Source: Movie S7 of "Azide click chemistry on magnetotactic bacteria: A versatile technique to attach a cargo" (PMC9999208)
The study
The authors grow Magnetospirillum gryphiswaldense MSR-1, a swimming bacterium that makes intracellular magnetic particles (magnetosomes), with the modified amino acid 3-azido-D-alanine, so that azide (N3) groups may be built into the cell wall. They test how this affects the cells, and whether dyes or beads carrying DBCO can be coupled to them without copper.

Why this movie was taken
It is part of the tests with a large cargo. Azide-fed MSR-1 were mixed with 10 µm Micromer-DBCO beads for 1 h and washed, then viewed in a custom magnetic microscope under a 3 mT rotating magnetic field. The view is a single greyscale transmitted-light panel, with no fluorescent marker shown. The large round object is a bead. There is no printed clock or scale bar; frame interval, rotation frequency, and when the field is on are not stated. The movie number follows the caption and file order.

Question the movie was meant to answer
How do the bead and the bacteria on and around it behave in a rotating magnetic field?

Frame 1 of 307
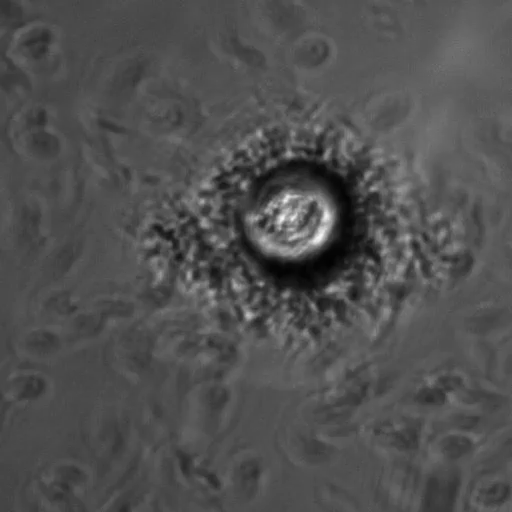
Magnetospirillum gryphiswaldense is a spiral, flagellated bacterium whose chain of magnetite-filled magnetosomes acts as a compass needle. A magnetic field exerts a torque on the chain and turns the whole cell, while flagella provide propulsion. In a rotating field, each free cell should try to follow the field, and cells fixed to a bead could pass their combined torque to it. Cells fed 3-azido-D-alanine may build azide into their peptidoglycan, where the bead's DBCO could click to it. Because this wall lies beneath an outer membrane, it is uncertain how much azide a bulky bead can reach. The experiment probes whether attachment is firm enough for cells and bead to move as one.

At the start, the 10 µm bead sits within a dense crowd of bacteria that survived the wash. The crowd reaches well beyond the bead surface and is uneven, so its outer cells cannot all be bonded to the bead; they probably stick to one another or to the glass. Mottling over the bead's bright centre suggests cells above or below it, though the bead also acts as a lens. Scattered, mostly out-of-focus cells or small clumps lie farther away. One frame cannot reveal rotation, swimming or covalent attachment.

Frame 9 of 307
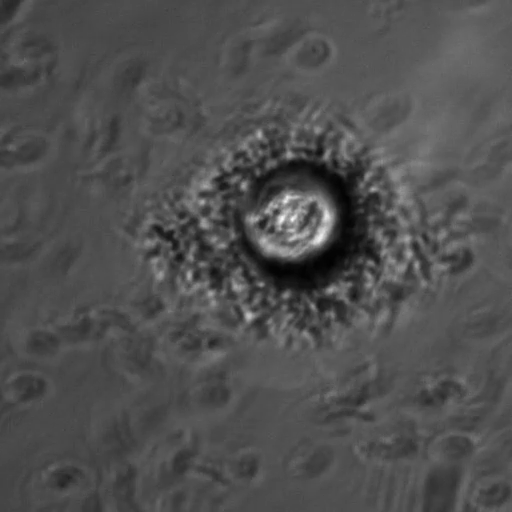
The loosely held cells are turning while the bead and the bacteria packed against it stay put. Just outside the crowd, slender cells swing counterclockwise, one passing from a shallow tilt through horizontal to nearly upright, about a quarter turn. A neighbour turns the same way from a steeper start. This shared direction fits magnetosome chains being pulled round by the rotating field, and the turning involves little travel, unlike a swimming run. The cells are not all at the same angle, perhaps because some lag, tilt out of plane or are partly stuck.

The mottling over the bead keeps its pattern, as do most cells beside it; only the crowd's looser outer edge, mainly on one flank, shifts. If those inner cells carry magnetosomes, they too feel torque, but adhesion to bead, glass or one another probably resists it, and chains fixed in mixed orientations would partly cancel. The bead has not rotated so far, which neither proves nor excludes click bonding.

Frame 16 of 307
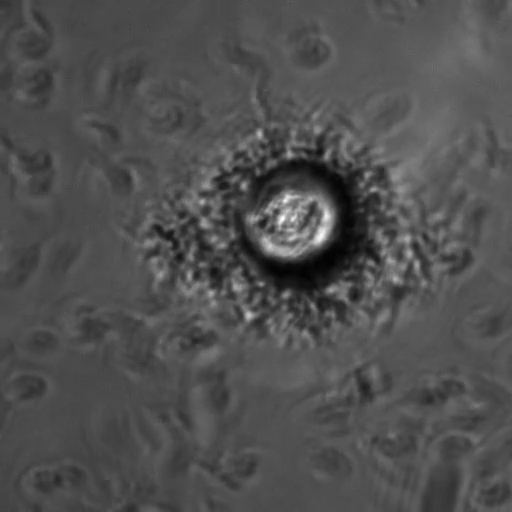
The free cells are still being turned counterclockwise by the field, and each seems to pivot about its own middle. On the crowd's left flank, slender cells come upright, briefly lining up almost end to end like a wavy string, then tip past vertical and separate into distinct slanted pieces. A rigid chain would have swung round whole, so these are probably separate cells, or loosely linked ones, each torqued by its own magnetosomes. Farther out, another cell steepens from a shallow tilt, while a faint neighbour barely changes angle; it may be stuck to the glass or carry too weak a chain. Above the crowd, a similar thin strand comes upright at its edge, perhaps a loosely tethered cell or several overlapping ones.

The bead's mottling and the dark clusters packed in the crowd keep their orientation while the free cells turn substantially. The bead-bound mass thus still resists any torque its cells generate, most simply because it is anchored to the glass.

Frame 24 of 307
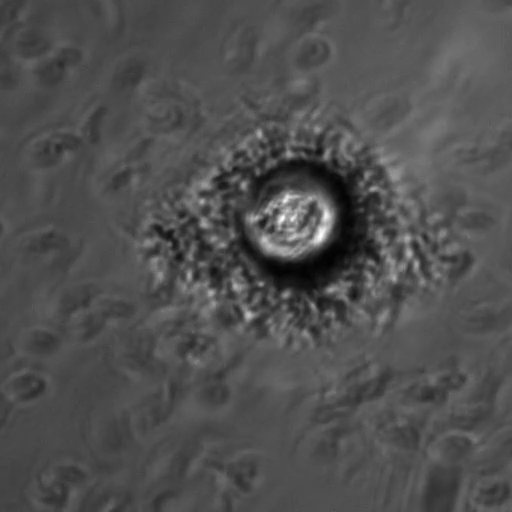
The field keeps turning the free cells counterclockwise while the bead-bound mass resists it. Left of the crowd, one cell or small clump goes from steeply tilted, through horizontal, to rising the other way, and another passes through vertical and comes almost flat, about a third of a turn. These cells turn at similar rates but at different angles, the one nearest the crowd ahead of its neighbour. That suggests they follow the field with different lags, set by each cell's magnetic moment against its viscous drag, although tilt out of plane could contribute. They drift little, so swimming adds little to the motion.

The thin strand above the crowd was at least two cells. Its outer part comes away and turns on its own, while its inner part keeps its foot at the crowd's upper edge and tips counterclockwise past vertical, shortening as it goes. This inner cell is probably held near one end by the crowd, so a cell can stay joined to the mass and still be pulled round by its magnetosomes. The bead's mottling, the packed cells and a few outlying dark clumps keep their orientation, so adhesion there still outweighs the magnetic torque.

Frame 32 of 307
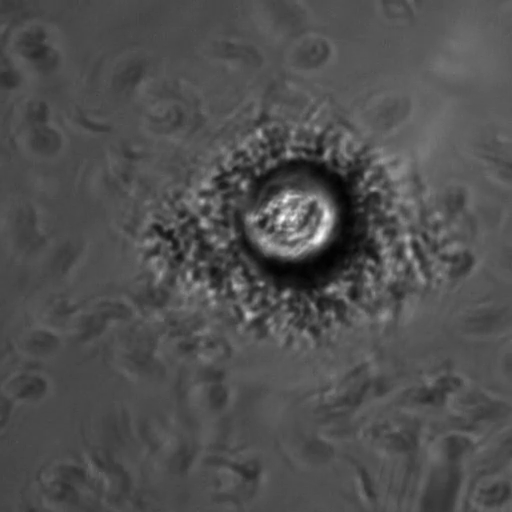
The rotating field carries the free cells through roughly another quarter turn counterclockwise, about the same pace as before. Left of the bead, one slender cell goes from nearly upright, past vertical, to almost flat, while its neighbour rises from a shallow tilt to upright. Both turn smoothly and the first stays ahead, so their phase lags persist, as expected if magnetic torque is steadily balanced by viscous drag. A curved cell or pair lower down hardly turns beside a rotating neighbour, so it is probably stuck to the glass.

Below and to the right of the crowd, a thin, wavy cell appears to travel several micrometres roughly along its length as it turns. That could be flagellar swimming, but drift or the swinging end of a longer strand could look similar.

The bead's mottling and the packed cells keep their orientation. The crowd's right margin does shift, showing that looser cells there still respond, but they do not drag the anchored mass round.

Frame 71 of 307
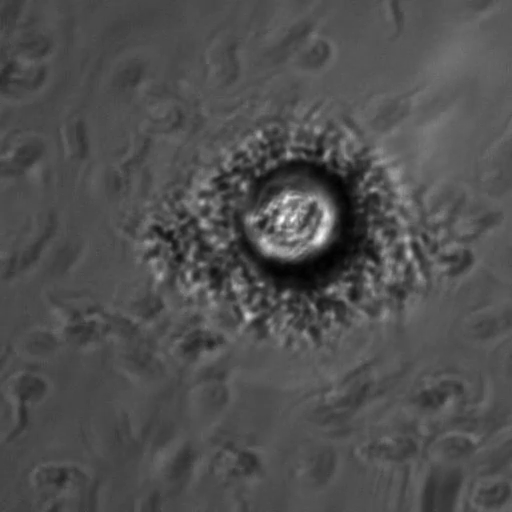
The bead-bound mass is holding against continued magnetic forcing, while the free cells keep turning around it. The mottling over the bead and the dark clusters packed on its flanks have neither rotated nor crept, and the crowd has not visibly shed its packed cells. Viscous drag alone would slow an unattached bead but still let it creep under a net torque, so this favours anchoring to the glass, or torques that largely cancel among differently oriented cells. It still does not show whether the bond to the bead is a click bond.

Up and to the left of the crowd, slender cells form a nearly horizontal wavy strand, then stand as separate upright pieces in nearly the same places. This strengthens the earlier reading of individual cells, each pivoting about its own middle. Farther down that side, a faint cell keeps one tilt while its neighbour changes angle, so it is probably stuck to the glass or too weakly magnetic to follow.

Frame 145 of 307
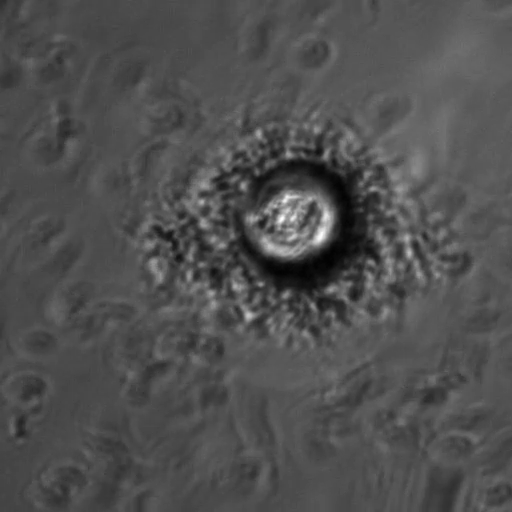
The field still turns the free cells counterclockwise at the earlier pace. A slender cell or pair up and to the left of the crowd passes through upright, leaned over and flat, then repeats those angles about every 15 frames. One full turn therefore takes about 30 frames, close to the quarter turn per 8 frames seen at the start. This fits synchronous following, with magnetic torque still able to overcome drag.

Farther left, a dark cell or clump appears to sweep round a small circle once per full turn, with its long axis roughly toward the centre. Not every rotor therefore pivots about its middle: this one is probably tethered at one end or is a longer aggregate partly out of focus. A cell swimming in circles should instead point along its path.

The bead's mottling and packed clusters match their earlier positions after several turns, without accumulated creep. That strengthens the case for anchoring to the glass, though near-complete cancellation of torques remains possible.

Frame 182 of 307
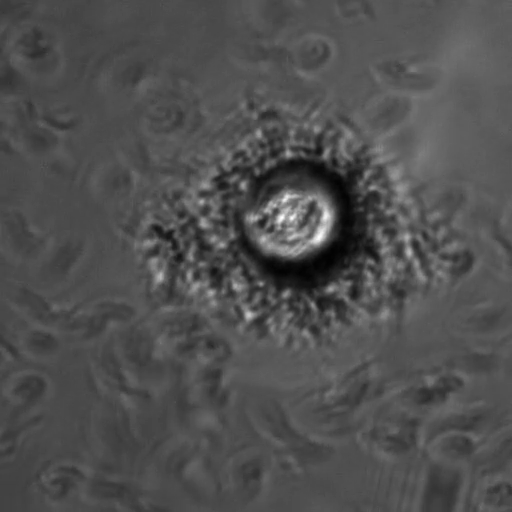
The field continues to turn the loose cells without moving the bead-bound mass, so the two populations remain mechanically separate. The bead's mottling and the dark clusters on its flanks keep the same orientation through a little more than one turn of the free cells. Up and to the left, cells return to similar angles after about 31 frames, so their rotation has not slowed detectably and most likely still follows the field. Nearer the crowd, a faint cell holds one slant beside a turning neighbour throughout, as expected if it is stuck to the glass.

Above and to the right of the crowd, a slender cell appears to enter and travel roughly half a bead diameter, changing from upright to nearly flat. Rotation alone should not carry a cell that far, so flagellar swimming or flow probably adds the displacement, assuming it is one cell throughout. The loose cells' response shows that magnetic torque is available; the packed mass's stillness still fits anchoring or cancellation, and says nothing specific about click bonding.

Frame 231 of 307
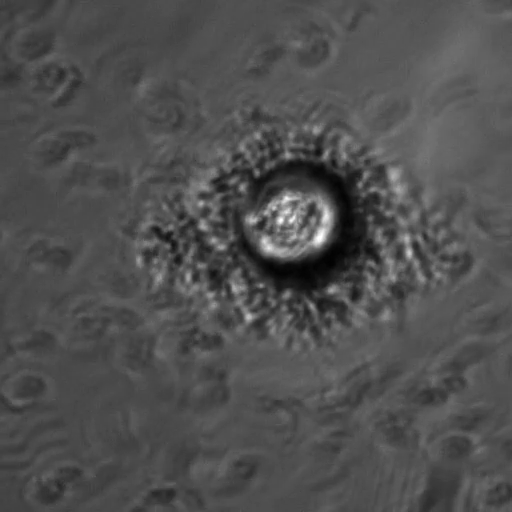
The field still turns the loose cells counterclockwise, and the bead-bound mass resists it until the last few frames. Left of the crowd, a slender cell swings from a steep slant through flat to upright, then leans past vertical, just over half a turn in about 19 frames. That matches the earlier rate, so magnetic torque still keeps pace with drag. As it turns, the cell also shifts a few micrometres toward the crowd; slow flow, weak swimming or rolling along the glass could each do this. The faint cell beside it keeps its slant throughout most of this, supporting attachment to the glass.

A darker cell or small clump at the crowd's lower left flattens into an arc, then fades, probably by leaving focus or separating.

The bead's mottling and packed clusters hold still through about one and a half more turns of the free cells. In the last two or three frames the bead then begins to move, by about 0.1 µm, and the packed cells on every side start to change with it, while faint fixed spots away from the crowd stay put. Some of the hold on the mass may be giving way, though this is still a very small motion and its cause is not visible.

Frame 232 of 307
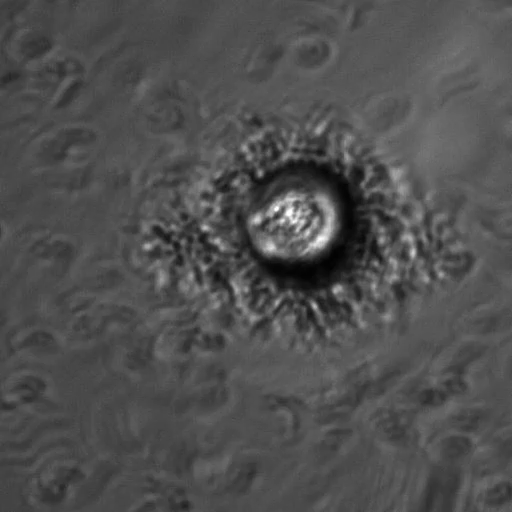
The bead and its packed bacteria lurch together, so the mass is held but not rigidly fixed. The bead shifts by about 0.3 µm toward its right flank in this one frame, roughly a twelfth of a turn in the time of the rotating cells, and the pattern of cells changes on every side of it. Fixed spots farther away do not shift with it, and the free cells continue round. Movement of the whole stage is therefore unlikely; the bead and its coat most simply slid, tilted or rolled slightly as a unit. The image also refreshes here, which sharpens some detail, and a change in the bead's height or the focus could add to this.

The bead's bright landmarks keep their angles, so it has not swung round in the plane of the field. A tilt would bring different attached cells into focus, which could explain why slender cells fanning outward below the bead, and others along its upper edge, now stand out. If their magnetosome chains follow their long axes, these mixed directions make partial torque cancellation plausible. The jolt could be magnetic torque overcoming a weak attachment, a push from a loose cell or outside disturbance; nothing seen identifies which.

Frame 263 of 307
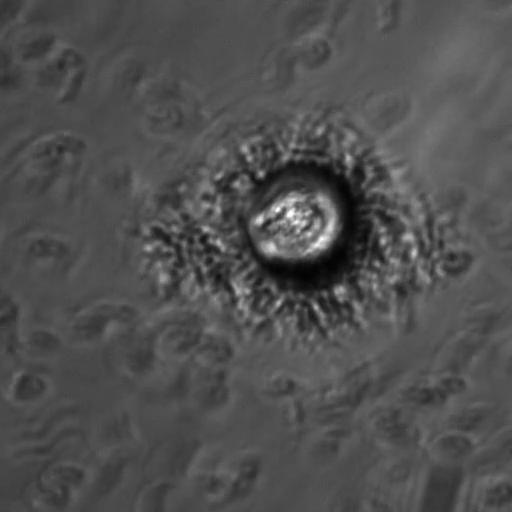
The field takes the loose cells through about one more full counterclockwise turn, while the bead and its packed bacteria settle into a slightly different pose and do not turn with them. Up and to the left of the crowd, a slender cell or pair leans steeply past upright, lies flat, then stands steep on the other side, about 60° per 5 frames. Left of the crowd, a cell or small clump that began nearly flat appears flat again after 31 frames. Both match the 30-frame turn, so these cells still follow the field without measurable slowing. A faint upright cell near the crowd keeps its angle among them, probably held by the glass.

The bead finishes its small jump within two or three frames, moving a little over 0.1 µm more, and then holds. It does not spring back, so the mass probably shifted to a new set of contacts rather than rocking elastically. After that its bright landmarks stay at the same angles, as do the bacteria lying along its upper edge and the radial fan below. The jump therefore did not free the bead to turn, and most of the hold must remain or have re-formed. Anchoring and torque cancellation still cannot be separated.

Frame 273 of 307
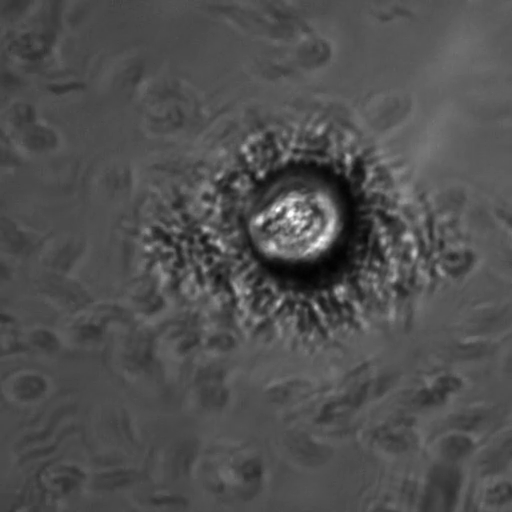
The rotating field turns the loose cells through another third of a turn counterclockwise, while the bead and its packed bacteria stay in register. Up and to the left of the crowd, a slender cell or pair goes from steep through leaning past vertical to almost flat, at the established rate. Several thin cells far apart, including some above, below and to the right of the crowd, now lie nearly flat together, as expected if one field direction sets the phase for all of them.

Left of the crowd, two blurred cells or small clumps pass from flat through upright to leaning past vertical, somewhat behind the flat cells, and both shift away from the bead. They may be circling about one end, rolling along the glass or carried by slow flow; the lower one also fades, probably leaving focus. Faint slanted and upright cells beside them hold their angles, so bulk flow does not turn the cells.

The bead's mottling and the radial fan below it are unchanged, so there is still no sign of collective rotation.

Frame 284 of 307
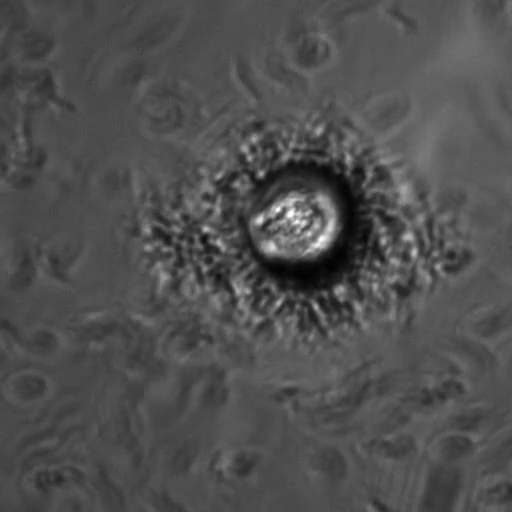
The field turns the loose cells about another third of a turn counterclockwise while the bead-bound mass stays put. Far up and to the left, a slender cell goes from nearly flat through upright to leaning past vertical; well above and to the right of the crowd, another starts nearly flat and ends at a similar lean. Their shared phase again fits one field direction setting their angles.

Left of the crowd, a slender, wavy cell comes into view below and travels upward about half a bead diameter in roughly five frames as it tips past vertical. Its path lies roughly along its body and the faint cells nearby do not move with it, so flagellar swimming steered by the turning field is more likely than bulk flow, if this is one cell throughout. Near the left edge, a dark clump lengthens into an upright group, perhaps several cells turning together or overlapping.

The bead's bright landmarks and the radial fan below keep their angles; only looser cells at the crowd's margins shift.

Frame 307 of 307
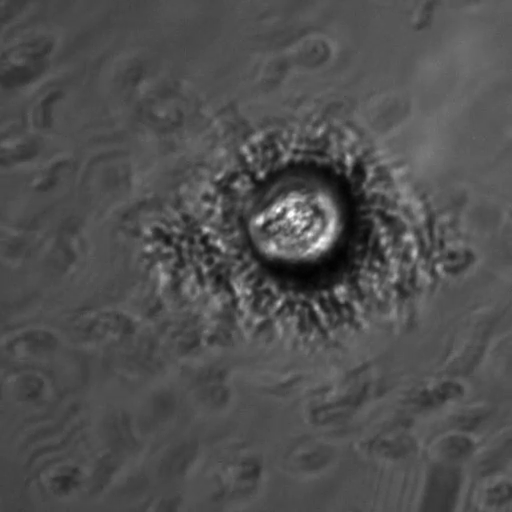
The field turns the loose cells about three quarters of a turn more, while the bead and its packed bacteria end the movie still not turning with them. Above and to the right of the crowd, a slender cell leaning past vertical regains that angle after 15 frames, then goes flat and steep, so it keeps the 30-frame turn to the end. Left of the crowd, two cells or small clumps briefly line up as one long upright strand before separating, again suggesting individually torqued cells. A faint slanted cell beside them stays fixed.

The bead's bright landmarks and the radial fan below keep their angles; only the crowd's outer margin shifts. Over roughly ten field turns, assuming synchronous following, the bead's cells have not acted as a motor for it: the mass made one small jump of about half a micrometre and otherwise stayed in place. Adhesion to the glass, cancelling torques, or both probably hold it. The packed cells moved with the bead in that jump, which fits mechanical attachment, but separating click bonding from nonspecific sticking would require azide-free cells as a control.

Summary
Magnetospirillum gryphiswaldense carries a chain of magnetite magnetosomes, so a rotating field torques the whole cell while viscous drag and adhesion resist. Loose cells turn counterclockwise from the first frames, about a quarter turn per 8 frames (frames 1–32). They keep about 30 frames per turn to the end, or roughly ten turns over the movie. Real time is unknown because the frame interval is not stated. The steady pace fits cells following the field synchronously, though the field's frequency is not given. A few cells also travel, probably by swimming (clearest near frame 284). Others hold one angle, probably stuck to the glass. At the crowd's upper edge a slender cell, apparently held near one end, repeatedly swings counterclockwise past vertical (frames 16–24, 122–128), so cells joined to the mass can still be pulled by the field.

The bead and the bacteria packed around it do not turn with the field: over frames 1–227 they rotate less than half a degree. They do jump once. Between about frames 229 and 234 the bead shifts by about half a micrometre and its coat of cells changes with it, while fixed spots elsewhere stay put; both then hold the new pose. This was most simply a small slide, tilt or roll of the whole mass. An image refresh at frame 232 accounts for part of the sharper look, and a change in height or focus may add to it, but neither easily explains a sideways shift spread over several frames. Anchoring to the glass, cancelling torques among mixed orientations, or both probably hold the mass otherwise.

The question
The movie answers this partly. The loose bacteria around the bead rotate with a common direction and rate (frames 9–32, 145, 263–307), whereas the bead and its packed bacteria show no sustained rotation; looser cells at the crowd's edge shift, and the bead with its coat makes one small jump (frames 229–234). Any rocking at the field's rate is no more than a few hundredths of a micrometre. In the companion Movie S6, apparently of the same bead, nearby cells do not turn together and the bead also keeps its pose. That supports the rotating field as the cause of the turning here, although S6's field setting is not stated. The movie does not show why the bead stays still or what made it jump, since a bead free of the glass is missing. It also cannot show click bonding without azide-free cells or beads lacking DBCO.

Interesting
First, the bead and its coat jump together after about seven and a half turns of the free cells (frames 229–234). Magnetic torque may have worked a weak contact loose, but a push or outside disturbance is possible from a single event. I am fairly sure the mass moved and unsure of the cause. Repeating the recording with the field on and off, and on passivated glass, would test it.

Second, bacteria below the bead fan out radially (clearest in frames 232–307), as if held by one end. In the paper's Movie S5, cells also stand out end-on from a bead. This could mean preferential attachment at a pole, or simply crowding. I am moderately sure of the arrangement and unsure of the cause. Imaging DBCO dye along single cells and counting end-on versus side-on contacts, with azide-free controls, would test it.

Third, the crowd extends several micrometres beyond the bead, so many cells probably stick to one another or to the glass. Azide feeding might alter surface stickiness, or the bead might trap clumps. I am confident of the extent, not of the cause. Comparing clumping in fed and unfed cells, with and without beads and on passivated glass, would help.

Fourth, neighbouring loose cells turn at similar rates but with different phases (frames 24–32). This could reflect differences in magnetosome number, cell length or drag near the glass, though tilt may contribute. I am moderately sure. Raising the field frequency until each cell slips, then counting its magnetosomes by electron microscopy, would test this.

